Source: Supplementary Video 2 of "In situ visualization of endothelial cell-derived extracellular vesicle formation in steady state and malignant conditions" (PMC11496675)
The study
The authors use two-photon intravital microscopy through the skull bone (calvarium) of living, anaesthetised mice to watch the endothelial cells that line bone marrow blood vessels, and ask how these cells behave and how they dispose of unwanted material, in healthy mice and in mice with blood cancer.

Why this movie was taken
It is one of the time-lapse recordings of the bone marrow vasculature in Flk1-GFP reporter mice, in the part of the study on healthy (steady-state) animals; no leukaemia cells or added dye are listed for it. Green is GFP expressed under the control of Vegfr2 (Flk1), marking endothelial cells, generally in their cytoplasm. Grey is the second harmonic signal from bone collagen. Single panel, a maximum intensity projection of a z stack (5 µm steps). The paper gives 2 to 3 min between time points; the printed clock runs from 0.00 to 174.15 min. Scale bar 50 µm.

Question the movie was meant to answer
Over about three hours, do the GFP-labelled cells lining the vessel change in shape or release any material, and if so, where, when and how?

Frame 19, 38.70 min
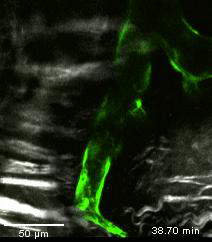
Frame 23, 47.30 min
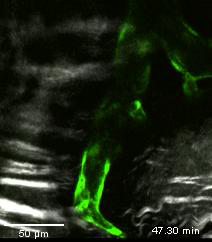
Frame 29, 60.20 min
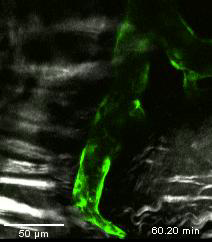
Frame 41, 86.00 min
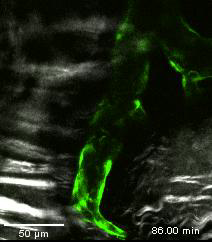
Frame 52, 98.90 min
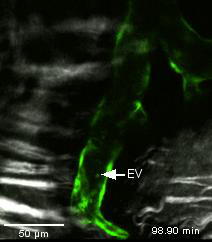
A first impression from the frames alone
A branch with no resolvable lumen at the start becomes a two-walled, oval space within three hours. Seen: the branch is a solid GFP strip about 5-6 µm wide at 0 min. A dim centre appears close to the bend at about 39-47 min and is seen further along later. By about 101-174 min it shows two clear walls around a dark oval roughly 10 µm across. Opening that starts at the bend and moves outward fits a collapsed capillary inflating from the parent lumen, or a lumen forming in a solid cord. Live lumen opening in adult healthy marrow would be notable. Depth drift is the main alternative, since collagen and GFP dim together at about 97-103 min, but the opening begins before that.

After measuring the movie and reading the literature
Branch seems to open as flanking bone shifts
In one movie, a thin marrow vessel branch changes from a solid strip to two walls over three hours, but its moving wall travels in step with a shift of the whole left-hand bone and the parent vessel widens too, so a tissue or focus shift is a likelier cause than a vessel opening itself.

The test that would settle this, slicing across the branch at each time point, needs the original z stack and could not be run. What follows concerns one branch in one movie.

The first reader saw a branch that starts as a solid green strip and ends as two walls around a dark oval. That is in the pixels. Its width rises from about 4.5 µm to 8-13 µm, and a dark centre appears first at the bend and later farther out, at 4, 37, 41, 60 and 67 min (5 of 5 positions in order). It is not smooth: the neck closes again into a bright node and later frames often lose the dark centre.

Did the branch open itself? The rest of the field suggests not. The parent vessel widens from 14 to 23 µm in the same period; the bone on the left shifts by 7.6 µm while the collagen on the right ends almost where it began, the same in 3 of 3 bone strips. The dividing line runs along the vessel. At 3 of 3 positions only the bone-side wall of the branch moves much, following the bone with rank correlations of 0.84-0.98. With slow trends and shared jitter removed, it still follows the nearby bone (0.43-0.76) and, more weakly, the distant bone (0.24-0.47).

Two causes remain: drift or tilt through a thin slab, or real separation of the flanking tissue. Supplementary Video 3, the same field in 3D, suggests only two or three planes (estimate); a thin slab grazing a tube shows a strip, and one through its middle shows two walls. Signals also dim near 103 min. The steady texture of the left bone keeps real separation possible.

Several results go against my reading. The wall moves up to about 2 µm more than the bone. A uniform shift does not by itself give the outward order. Displacement is as spread out in Videos 5 and 13, yet 0 of 7 segments there became two-walled, so movement alone is not enough; here it must pull the two sides apart or change the depth. Detrended branch and parent widths were not linked.

Inflation or lumen formation therefore stays possible, at about 15%, with no marker of plasma or red cells. The pages and figures I opened do not mention the branch. Passive displacement of marrow vessels is already proposed (PMC5735140). I rank this as most likely a movement or depth artefact, of low interest.

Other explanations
1. Collapsed capillary inflating from the parent lumen (about 11%). For: dark centre appears from the bend outward at 5 of 5 positions; oval final form; 0 of 7 control segments opened although Video 13 moved. Against: bone and parent vessel shift with it, only the bone-side wall moves (3 of 3 positions), and the neck re-closes to a bright node from about 60 min and after 103 min. Untested: flow, plasma.
2. New lumen in a solid cord (about 4%). For: no resolvable lumen at 0 min. Against: as above; a 4.5 µm strip is also what the edge or roof of an open tube looks like in a thin slab.
3. A bright endothelial cell body moving along the branch and exposing thin walls (about 7%; may add to the main account). For: the bright block retreats outward in frames 19-29. Against: does not explain widening of the outline.
4. Two misregistered copies of one wall, such as a tile seam (about 2%). Against: oblique boundary along the vessel; parent vessel not doubled.
5. Noise, saturation or compression (about 1%): cannot give the widths.

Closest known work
Nearest: PMC5735140 (Reismann 2017; passages opened). Healthy marrow vessels, also in calvarium, remodel over hours to days, small ones most; the authors favour passive displacement by surrounding tissue. Same: passive displacement of vessel walls in healthy marrow. Different: longer intervals, 3D volumes, position stability checked. Left as new here: only a finer time course of one branch, whose cause is untested.
PMC7156750 (2020; passages opened): calvarial sinusoids 20.8 ± 5.2 µm, arterioles 6.3 ± 1.2 µm; gives normal sizes. No spontaneous lumen opening in the passages read.
PMC4401649 (zebrafish pruning; search listing only, not opened): lumen collapse, the reverse process.
Four searches listed no paper on live lumen opening in adult calvarial marrow; this is a limited search.

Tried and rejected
- Saturation alone: rejected, the outer width doubles.
- Total width as the tested quantity: noisy, and its detrended link to parent width was absent; wall position used instead.
- Bone edge by threshold: unstable; texture correlation used.
- First registration included the scale bar; repeated without it.
- Displacement spread as a marker of Video 2: failed, Videos 5 and 13 are as spread (first attempt crashed).
- Raw frame-level correlation as proof: weakened by common jitter, so repeated with the right collagen removed.
- Slab thickness from Video 3 is an estimate from a perspective render.

